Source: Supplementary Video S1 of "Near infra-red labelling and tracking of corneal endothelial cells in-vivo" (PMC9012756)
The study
The authors label corneal endothelial cells, the single layer lining the back of the cornea, with the near-infrared membrane dye DIR, and image them in living rabbits after wounding or after transplantation of human donor grafts.

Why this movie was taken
It was recorded in a New Zealand white rabbit that had received a human endothelial graft (DMEK: Descemet's membrane with its endothelium) stained with DIR before surgery. The eye was examined at about day 28, when it showed corneal oedema and ciliary redness. Imaging used a clinical scanning instrument (Heidelberg HRA/Spectralis, ICG mode: 790 nm excitation, 800 nm long-pass filter). Single greyscale panel; bright means DIR fluorescence. The dye was applied to the human graft, not to the rabbit's own endothelium. No structures are labelled in the frames. Scale bar 200 µm. Frame interval and total duration are not stated, and no clock is printed. The exact lens and focal plane are not stated.

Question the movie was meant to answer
Where is DIR signal found in this eye at this visit, and how does it behave over time?

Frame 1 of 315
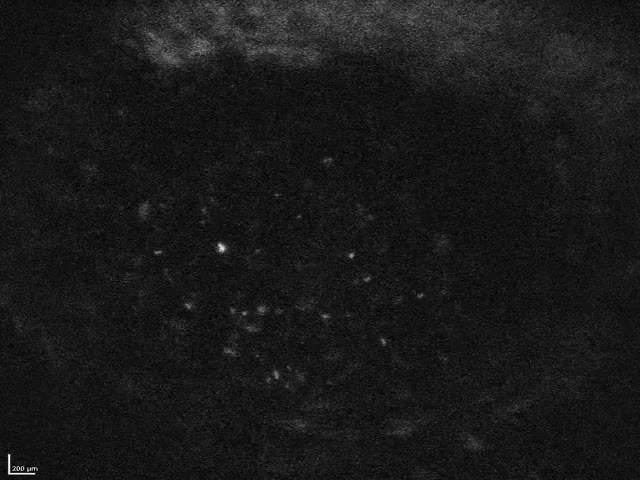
The corneal endothelium is a single layer of cells that keeps the cornea clear: its barrier slows aqueous humour leaking into the stroma, while ion transport draws fluid back out. Here the donor layer is human, so the rabbit's immune system can attack it as foreign, and the oedema and ciliary redness at about day 28 suggest a failing pump in an inflamed eye, probably through rejection.

DIR sits in lipid membranes, so it marks material from the graft but not necessarily living graft cells. In other systems, dye from dying cells passes on in debris or is taken up by phagocytes.

At this visit the graft does not appear as a continuous labelled sheet. DIR is confined to scattered spots over a mostly dark central area, the brightest several tens of micrometres across. That exceeds a single endothelial cell, roughly 20 µm, so it may be a clump, a loaded macrophage or a blurred point. Dye dilution or a focal plane off the graft could also hide surviving cells. The hazy signal around the periphery may come from iris or limbal tissue, but its depth is unknown.

Movement will help separate these: spots held in tissue should shift together with the eye, whereas free cells or debris should drift with the aqueous.

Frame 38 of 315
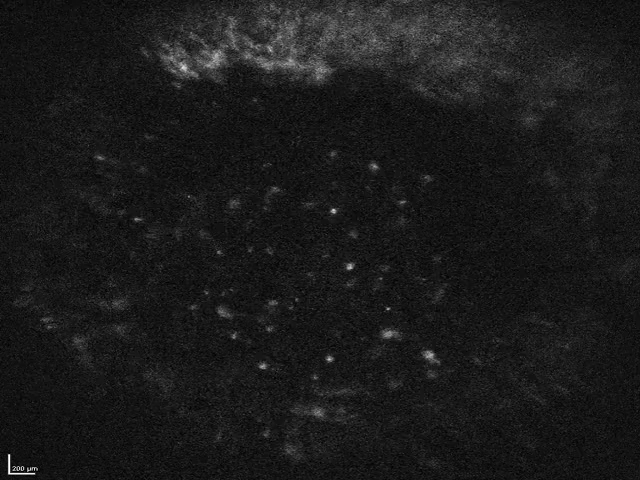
DIR-labelled material is drifting freely through the aqueous humour of the anterior chamber, so most spots are not cells anchored in an endothelial sheet. For most of the interval the hazy peripheral tissue barely moves, yet the spots travel past it in broadly the same direction at different speeds: the brightest covers under 200 µm, others several hundred µm or more. A fainter spot overtakes the brightest one, which whole-eye motion cannot produce.

Such graded speeds suggest sheared flow across the chamber's depth. In other eyes, aqueous cooled at the cornea sinks while aqueous warmed by the iris rises; convection is therefore likely, although gravitational settling could contribute.

The particles may be shed graft cells, membrane debris or dye-loaded immune cells; the movie cannot tell which, or whether they are alive. One blurred spot sharpens into a short streak, probably by changing depth or tumbling. Late on, the peripheral tissue shifts and sharpens too, so the apparent increase in spots there probably reflects focus, not new shedding.

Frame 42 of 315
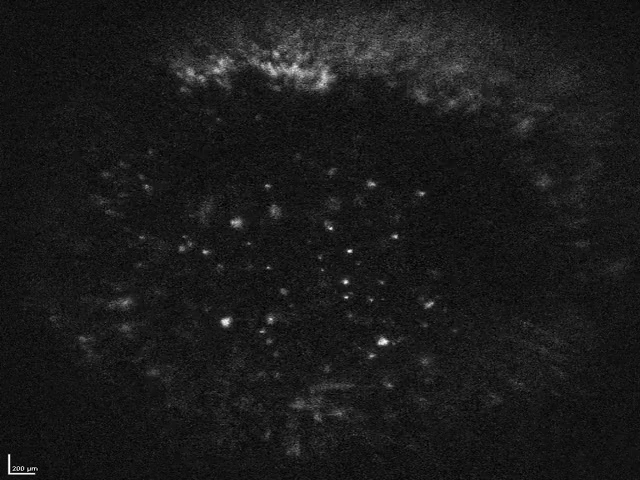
The aqueous humour is still carrying DIR-labelled material as a loose group, and nothing suggests fresh shedding from the graft. Most central particles move roughly 50-150 µm, away from the brightest peripheral tissue, in steady steps and with neighbours largely keeping their spacing. That suits slow bulk transport such as convection, with settling still possible; self-driven crawling would give more individual paths.

The peripheral tissue behaves differently, edging inward from all sides without joining this drift. Pupil constriction could do that if this tissue is iris, but particles on opposite sides also converge slightly while many spots and the tissue sharpen, so a focus and scale change is likelier. It probably also accounts for part of the speed difference between particles here, making this interval weaker evidence for sheared flow.

Several hazy patches tighten into points while others stay diffuse, suggesting that the particles occupy different depths. Whether they are cells or debris remains unresolved.

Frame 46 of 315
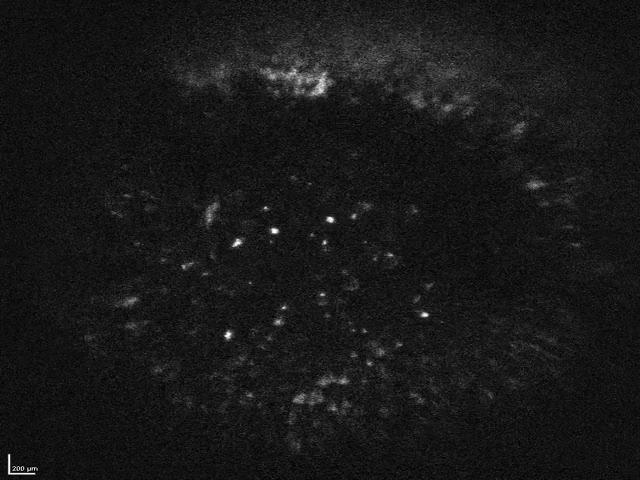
The aqueous humour keeps carrying the labelled group in the same direction, away from the brightest peripheral tissue, with most particles keeping their spacing. Particles nearer that tissue advance about 130-170 µm and those farther away about 80-100 µm. The peripheral tissue still edges inward, so part of this gradient is the continuing focus and scale change, not sheared flow.

One elongated, hazy body behaves differently. It moves only about 50 µm, mostly inward like the periphery, while a compact particle beside it travels about 150 µm. It is probably attached, perhaps to graft, iris or a fibrin strand, or lies in much slower fluid; so not all central DIR is freely suspended.

Several hazy particles sharpen while previously crisp ones blur, some into faint rings, which fits a shifting focal plane through particles spread in depth. These brightness changes therefore give no evidence of dye loss, cell death or new shedding.

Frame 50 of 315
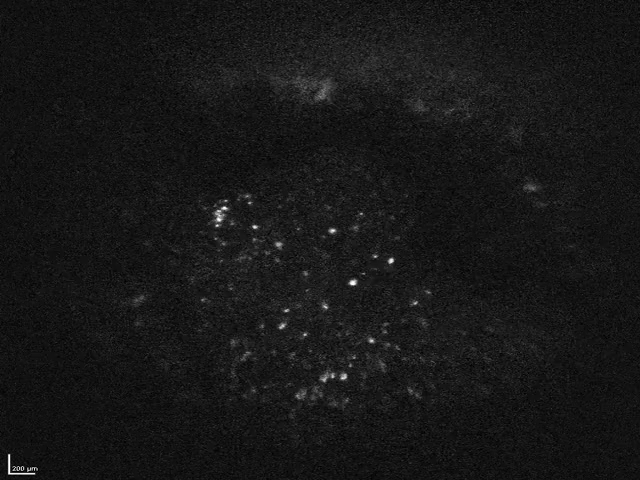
DIR-labelled material now separates into two populations: particles drifting in the aqueous, and others nearly fixed in place. Several compact particles continue about 80-120 µm away from the brightest peripheral tissue, while two hazy, ring-like spots near the centre barely move yet sharpen into some of the brightest points. Spots at the far side shift only slightly inward, so the earlier emphasis on free drift underestimated how much DIR may be held or lie in slow fluid.

The elongated body resolves into a cluster of several separate points and again moves little. It is therefore an aggregate, not one large cell. It could be surviving graft cells, debris caught in fibrin, or dye-loaded immune cells stuck to a surface, as keratic precipitates do in other inflamed eyes.

Peripheral tissue blurs as these points sharpen, so focus is moving to another depth, perhaps toward the posterior cornea. A field of fine speckle and haze emerges with them and ends at a fairly sharp, curved border, with a dark gap between it and the brightest peripheral tissue. An edge like this could be that of the graft or of its labelled part, although an opening in front of or behind the layer could also frame it. It shows no recognisable endothelial mosaic and cannot show that the graft survives.

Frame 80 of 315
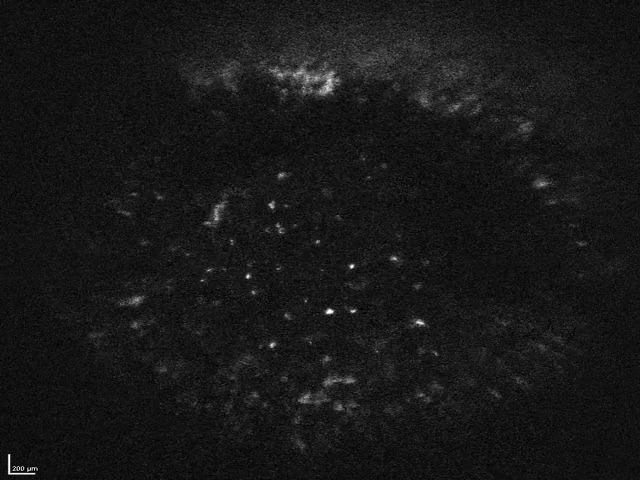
One layer of the eye now holds DIR in place, and the aqueous flows past it at a different depth. For about twenty frames nearly every resolved point is motionless: the clustered aggregate, the bright central points and a row on the far side keep their arrangement, shifting together by at most a few tens of micrometres. Only a few faint particles still cross this area, at roughly 10-25 µm per frame. The points dim and return at the same sites, so this is refocusing, not dye loss.

The fine speckle returns in the same pattern before and after the dimming, so it is attached material and not noise. With its haze it fills a field more than 1 mm across whose sharp, concave border stays put, leaving an unlabelled bay beside the brightest peripheral tissue. That is the most sheet-like DIR so far. It may be graft, with a bare area beyond its edge, but debris and dye-loaded immune cells stuck to the host surface remain possible, and no endothelial mosaic is resolved.

Sharpness moves from the outer part of the field to the centre and back as focus changes, as it would across a dome such as the posterior cornea. Once focus returns toward the peripheral tissue, compact particles move about 150-220 µm away from that tissue in the last few frames, so the aqueous is still flowing, probably by convection.

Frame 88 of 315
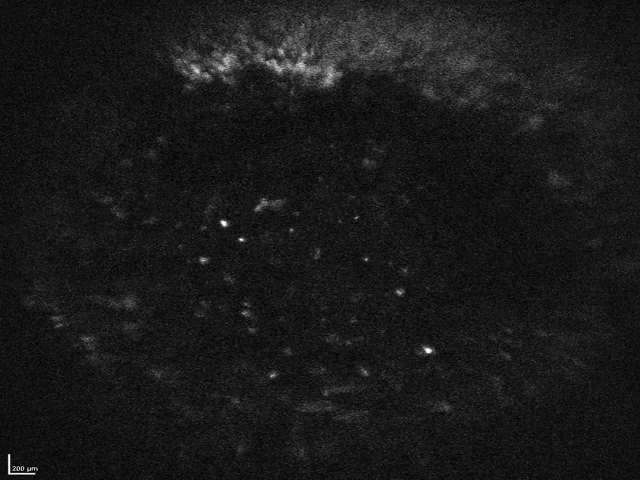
The aqueous is carrying DIR-labelled particles in one direction past material that stays put. Most compact particles move about 200-280 µm away from the brightest peripheral tissue in steady steps, keeping roughly their arrangement. The clustered aggregate and the smears at the far side shift only a few tens of micrometres. One particle sharpens within the aggregate's outline and leaves it. Faint haze just upstream earlier suggests that it was drifting past at another depth, although detachment cannot be excluded.

The peripheral tissue now edges outward as focus changes, opposite to its earlier inward shift. Such expansion should speed up the farther particles, yet they remain slower than several nearer the centre, which strengthens the case for real velocity differences such as shear in convecting aqueous; differences in sinking speed could add to it.

The aggregate fades as nearby particles sharpen, so it has probably left focus without dispersing. A compact upstream particle becomes a hazy, elongated group as it drifts, so some suspended DIR may also travel as clumps, live or dead.

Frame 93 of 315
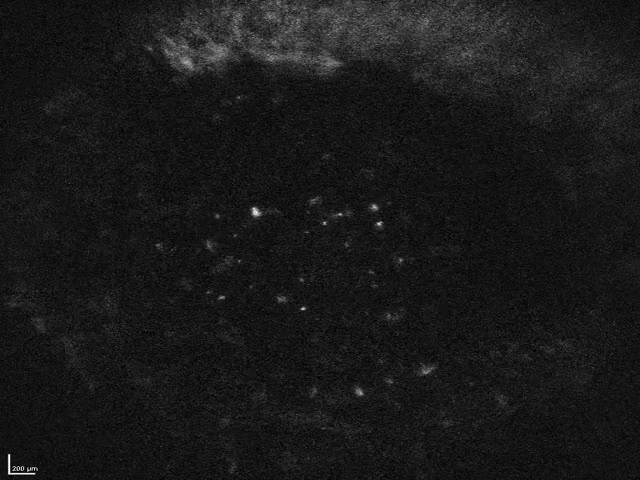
Aqueous flow differs with depth here. Focus keeps moving away from the layer of fixed points: the peripheral tissue still expands outward and now blurs, and a slower set of DIR-bearing bodies comes into view. The bright central particle and its smaller companion travel about 160 µm away from that tissue in even steps while softening into haze. The hazy elongated body beside them advances only about 60 µm in the same direction, yet sharpens. Continuing outward expansion explains little of this difference near the centre, though it contributes to the roughly 150 µm advance of far-side particles.

So the fast current seems to lie between the fixed layer and this slower fluid. Thermal convection could produce that: in a model of an upright eye, aqueous descends along the posterior cornea and rises along the iris (PMC5260046), so flow must slow and turn somewhere between. The slow bodies would then be deeper in the chamber, not against the cornea, but their depth is inferred from focus alone.

The elongated body resolves into one dominant compact body with a faint tail, so the earlier impression of a suspended clump was at least partly defocus. The tail may be fibrin, debris or another cell. Several central points sharpen from haze while drifting slowly, so they were probably already present. They form no endothelial mosaic, and whether they are living graft cells remains unknown.

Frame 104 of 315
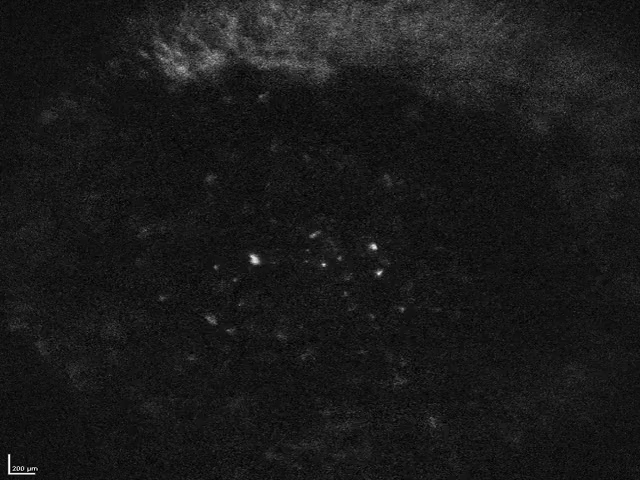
The aqueous is carrying almost the whole central group of DIR-bearing bodies as a loose constellation. For most of the interval the peripheral tissue hardly moves, and the bodies travel about 110-190 µm away from it at roughly 18 µm per frame, about half the speed of the faster layer seen earlier. The compact body with the faint tail and the small points around it travel together, so they are suspended in this slower fluid.

Speeds still differ within the group. A hazy particle on one flank advances about 300 µm, nearly twice as far as the brightest body, passing a diffuse neighbour, while an elongated spot near the centre covers only about 110 µm. Flow that varies with depth, such as sheared convection, explains this better than whole-eye motion.

In the last step the eye itself starts to move. The group jumps about 130-200 µm, several times its usual step, while the peripheral tissue appears to shift only about 45 µm. The scanner builds each frame line by line, so the tissue was probably recorded before most of the movement; a surge of flow is not needed. Fainter spots follow from upstream, probably recirculating or entering focus; nothing shows new shedding from the graft.

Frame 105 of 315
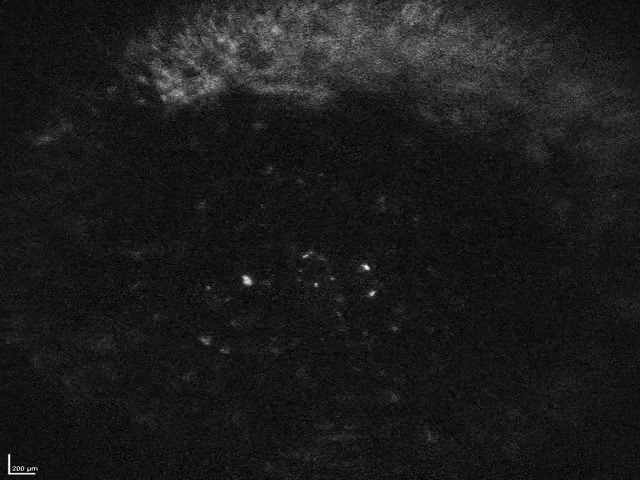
The eye itself has moved, and this step says little about aqueous flow. The peripheral tissue jumps by about 190 µm and the central DIR-bearing bodies by about 150-160 µm in nearly the same direction, and the central bodies keep their spacing almost exactly, so the globe probably rotated or the head shifted. The movement had already begun in the previous step.

The jump shrinks steadily across the field, from about 190 µm at the tissue to about 130 µm on the far side, the reverse of the gradient in the previous step. That is what a frame recorded line by line would show as a movement ends. It also explains why hazy spots between the tissue and the centre appear to move up to about 50 µm farther than the brightest bodies; real drift or a different depth is not needed.

The shift brings more peripheral tissue into view, with a coarse meshwork that suits iris stroma, though this remains a guess. Centrally, the elongated spot now looks like small joined points beside a faint arc, probably an aggregate or strand of debris; it does not establish surviving endothelium.

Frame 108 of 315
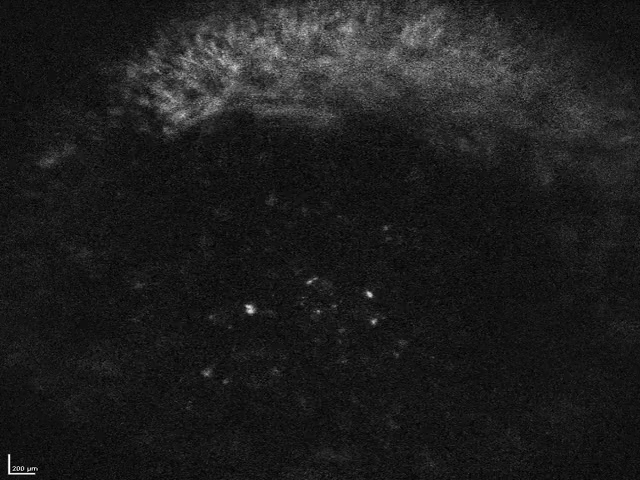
The eye is still moving and the aqueous adds a little drift of its own. Peripheral tissue and the central DIR-bearing bodies all shift the same way, by about 165 µm for the tissue, 210 µm for the central group and up to 250 µm for the far-side particles. The tissue lags mainly at first; afterwards nearly everything advances by similar amounts. The extra 40-60 µm is about what the earlier steady drift would add over three frames, so slow flow accounts for it, although parallax from eye rotation or distortion of the scan during movement could contribute.

The central group keeps its side-to-side spacing, showing no crawling or dispersal. Its brightest member now looks two-lobed, so it may be a pair of cells or fragments, and the elongated spot narrows to a short rod while the arc beside it fades, probably through focus or tumbling.

The peripheral tissue sharpens into partly radial strands, which strengthens, without proving, its reading as iris stroma. Its signal may therefore be partly autofluorescence or reflection, not DIR from the graft.

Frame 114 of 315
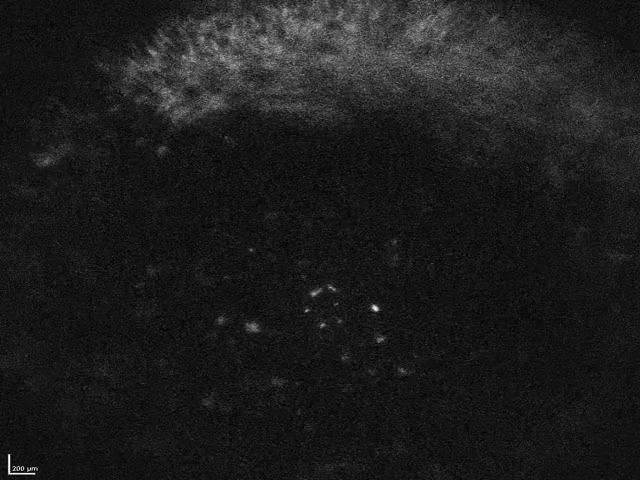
The aqueous is again carrying DIR-bearing bodies past nearly stationary peripheral tissue, so eye rotation or scan distortion cannot account for this drift. The bodies advance in fairly even steps away from that tissue: about 90-140 µm for most of the central group, but about 200 µm for a hazy far-side particle. Shear in convecting aqueous remains the likeliest reason.

One hazy particle at the tissue's inner margin separates and moves about 140 µm inward. It keeps pace with the free bodies, so it was probably passing in front of the tissue; local detachment is possible but not shown.

The elongated spot and faint arc sharpen into a broken ring of rods and points, roughly 250 µm across, so the arc had not dispersed. Its members travel together, suggesting a shared scaffold, perhaps fibrin or a curled membrane fragment, although neighbours in the same flow could keep spacing too. Meanwhile the two-lobed body blurs as its neighbours stay crisp, which suggests a different depth rather than dye loss.

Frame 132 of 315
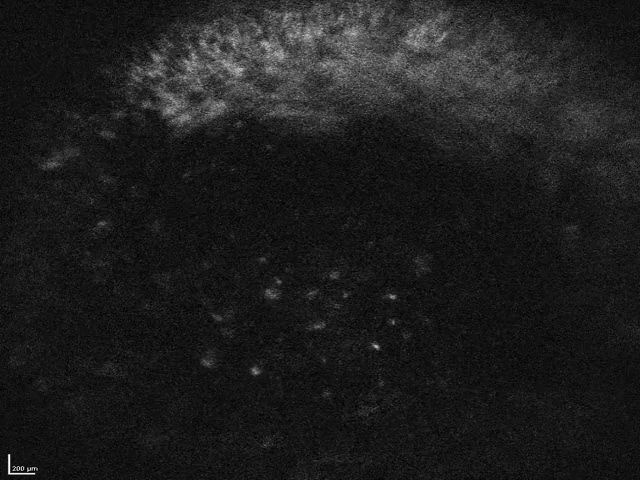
The aqueous is moving DIR-bearing bodies at clearly different speeds, as expected if they lie in different layers of a sheared convective flow. The brightest body and a neighbour advance steadily, about 300-340 µm away from peripheral tissue that shifts only slightly. A hazy flank particle covers about 400 µm and sharpens, while a small upstream point makes only about 80 µm of downstream progress. A hazy body separates from beside that point and passes it, so the slow point is probably close to a surface or weakly held.

The broken ring is being pulled out of shape: its main rod advances past slower members, closing on one and leaving another over 100 µm behind. This weakens my earlier shared-scaffold idea; these are more likely separate cells or fragments, although a flexible strand remains possible.

Late on, the ring blurs as peripheral tissue and different particles sharpen, so the apparent increase in central bodies probably reflects focus plus arrivals from upstream. It shows neither fresh shedding nor graft survival.

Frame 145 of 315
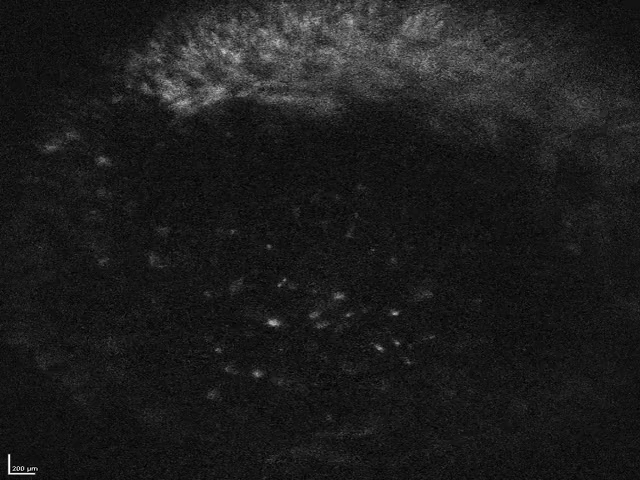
The aqueous keeps carrying DIR-bearing bodies at different speeds, but an eye movement late on hides part of that transport. For most of the interval the brightest central body advances steadily by roughly 290 µm while it sharpens, whereas two compact neighbours cover only about 120-150 µm. Peripheral tissue edges the other way. Tissue and bodies then jump back together by about 50-120 µm, so the bodies' small net displacement does not mean that flow stopped or reversed.

On one flank, a compact particle passes an elongated hazy body that moves with the peripheral tissue. That body is probably attached there, and the particle free in front of it. A pair of particles also leaves the tissue's inner margin, travels inward at drift speed and blurs out. That suits suspended material passing in front of the tissue better than detachment from it.

Upstream points emerge with little drift before the jump, suggesting a slower or attached layer coming into focus. They still form no endothelial mosaic, so graft survival remains unproven.

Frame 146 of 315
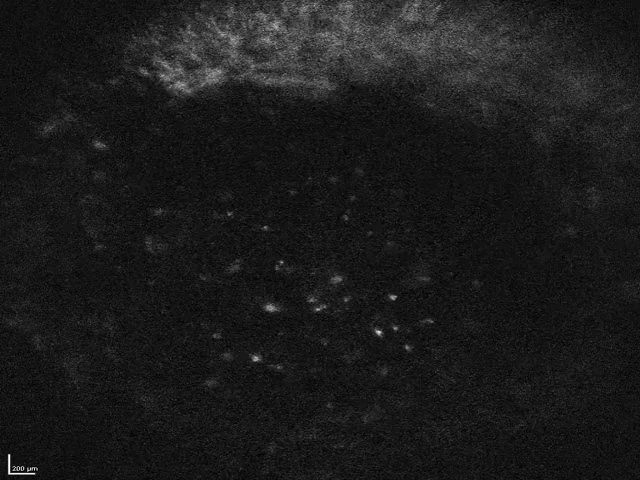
The eye has moved again, so this single step says little about aqueous flow. Peripheral tissue shifts about 130-140 µm outward and the DIR-bearing bodies follow with their arrangement nearly intact, continuing the late jump seen before and running against the usual drift.

The bodies do not follow equally: upstream points move about 130-140 µm, the central group about 115-125 µm, and far-side particles mostly 75-115 µm. Continued drift, about 15 µm per frame before this movement, could hold the free ones back by a similar amount, but recording the frame line by line during the movement can create the same graded lag. On the flank, the elongated body keeps pace with the tissue while the compact particle beside it lags by about 20 µm, weakly supporting the view that the first is attached and the second free.

A close pair of central points now resolves into a tiny curved cluster roughly 60 µm across, probably several cells or fragments rather than one cell. Faint upstream points sharpen from existing haze, which suggests refocusing, not new shedding.

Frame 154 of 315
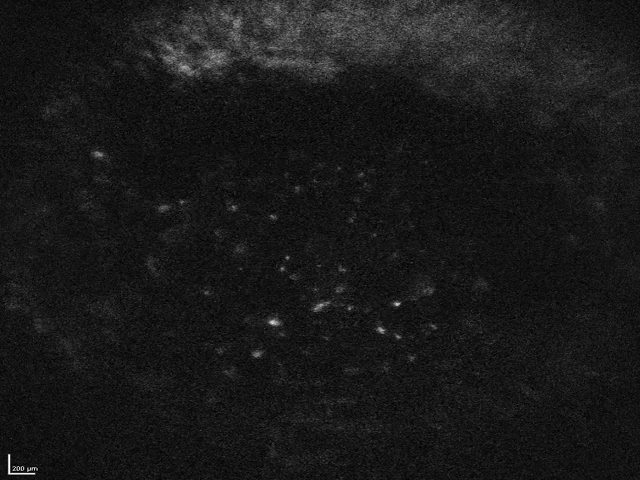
The aqueous resumes its usual drift, carrying DIR-bearing bodies at different speeds until another eye movement masks the transport. After a small initial shift, the peripheral tissue stays almost still while the brightest central body advances steadily, about 180 µm overall. Compact neighbours ahead of it cover only about 50-70 µm, so it closes on them, and one upstream point barely moves. This again suits sheared flow, with the slowest bodies near a surface or weakly held. Tissue and bodies then jump back together by about 50-100 µm, which is not flow reversal.

The tiny curved cluster is better read as at least two separate bodies: its points move apart steadily, from about 50 to 95 µm. Conversely, two nearby bodies merge into one bright elongated shape as the trailing one catches up, probably by overlapping at different depths or by touching; fusion is not shown.

On the flank, the elongated body follows the tissue while the compact particle drifts about 120 µm before the jump, strengthening the attached-versus-free distinction.

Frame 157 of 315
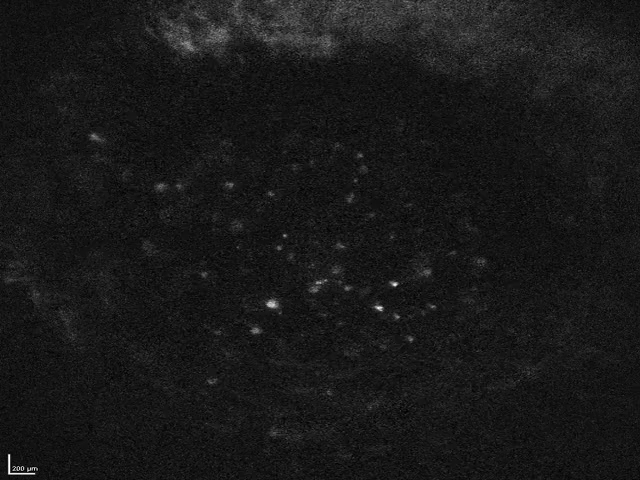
The eye is still moving outward, which largely hides aqueous transport: peripheral tissue shifts about 170 µm and nearly all DIR-bearing bodies follow by about 130-175 µm, keeping most of their arrangement. The brightest body lags at about 140 µm while a compact neighbour keeps pace with the tissue, so the gap between them narrows from about 270 to 230 µm. That closing continues the earlier difference in drift speed, probably because the neighbour lies in slower fluid or is weakly held, although scan distortion could contribute.

The bright elongated shape formed when two bodies caught up resolves into several separate points. This argues against fusion and favours a loose cluster or overlap at different depths.

On the far side, a faint curved tissue band becomes clearer, making the dark area look enclosed, as a pupil bordered by iris would be. A hazy point nearby sharpens, probably by refocusing; nothing shows fresh shedding or an endothelial mosaic.

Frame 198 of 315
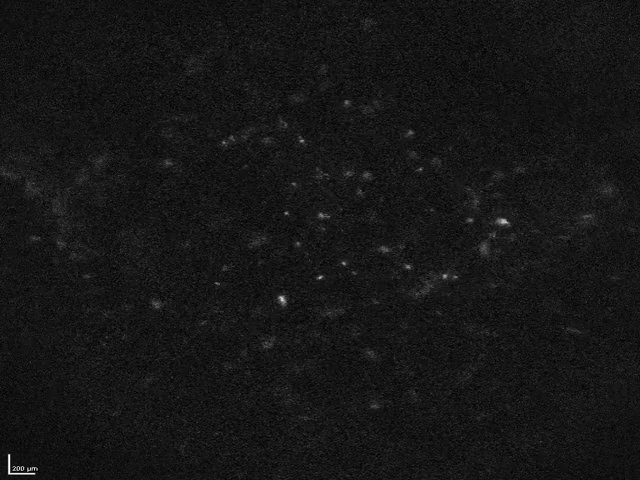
The aqueous keeps carrying DIR-bearing bodies downstream while the eye moves the other way, so the two motions nearly cancel for the fastest ones. The flank tissue shifts roughly 750 µm outward, mostly in two abrupt jumps, and the brightest peripheral tissue leaves view. Yet the brightest body ends almost where it began because it drifts back between jumps, a transport of about 700 µm relative to tissue.

Slower neighbours are displaced with the eye: a small rod ends nearly 500 µm farther upstream relative to the brightest body. Two bright central particles reverse their order along the flow, the trailing one passing the other by about 180 µm. Rotation alone would not produce this steady sorting, which strongly supports depth-dependent, probably convective flow.

On the flank, a hazy particle brightens into a compact body with an apparent tail. The tail then slides past it by about 250 µm, so it is probably separate material at another depth. No endothelial mosaic appears.

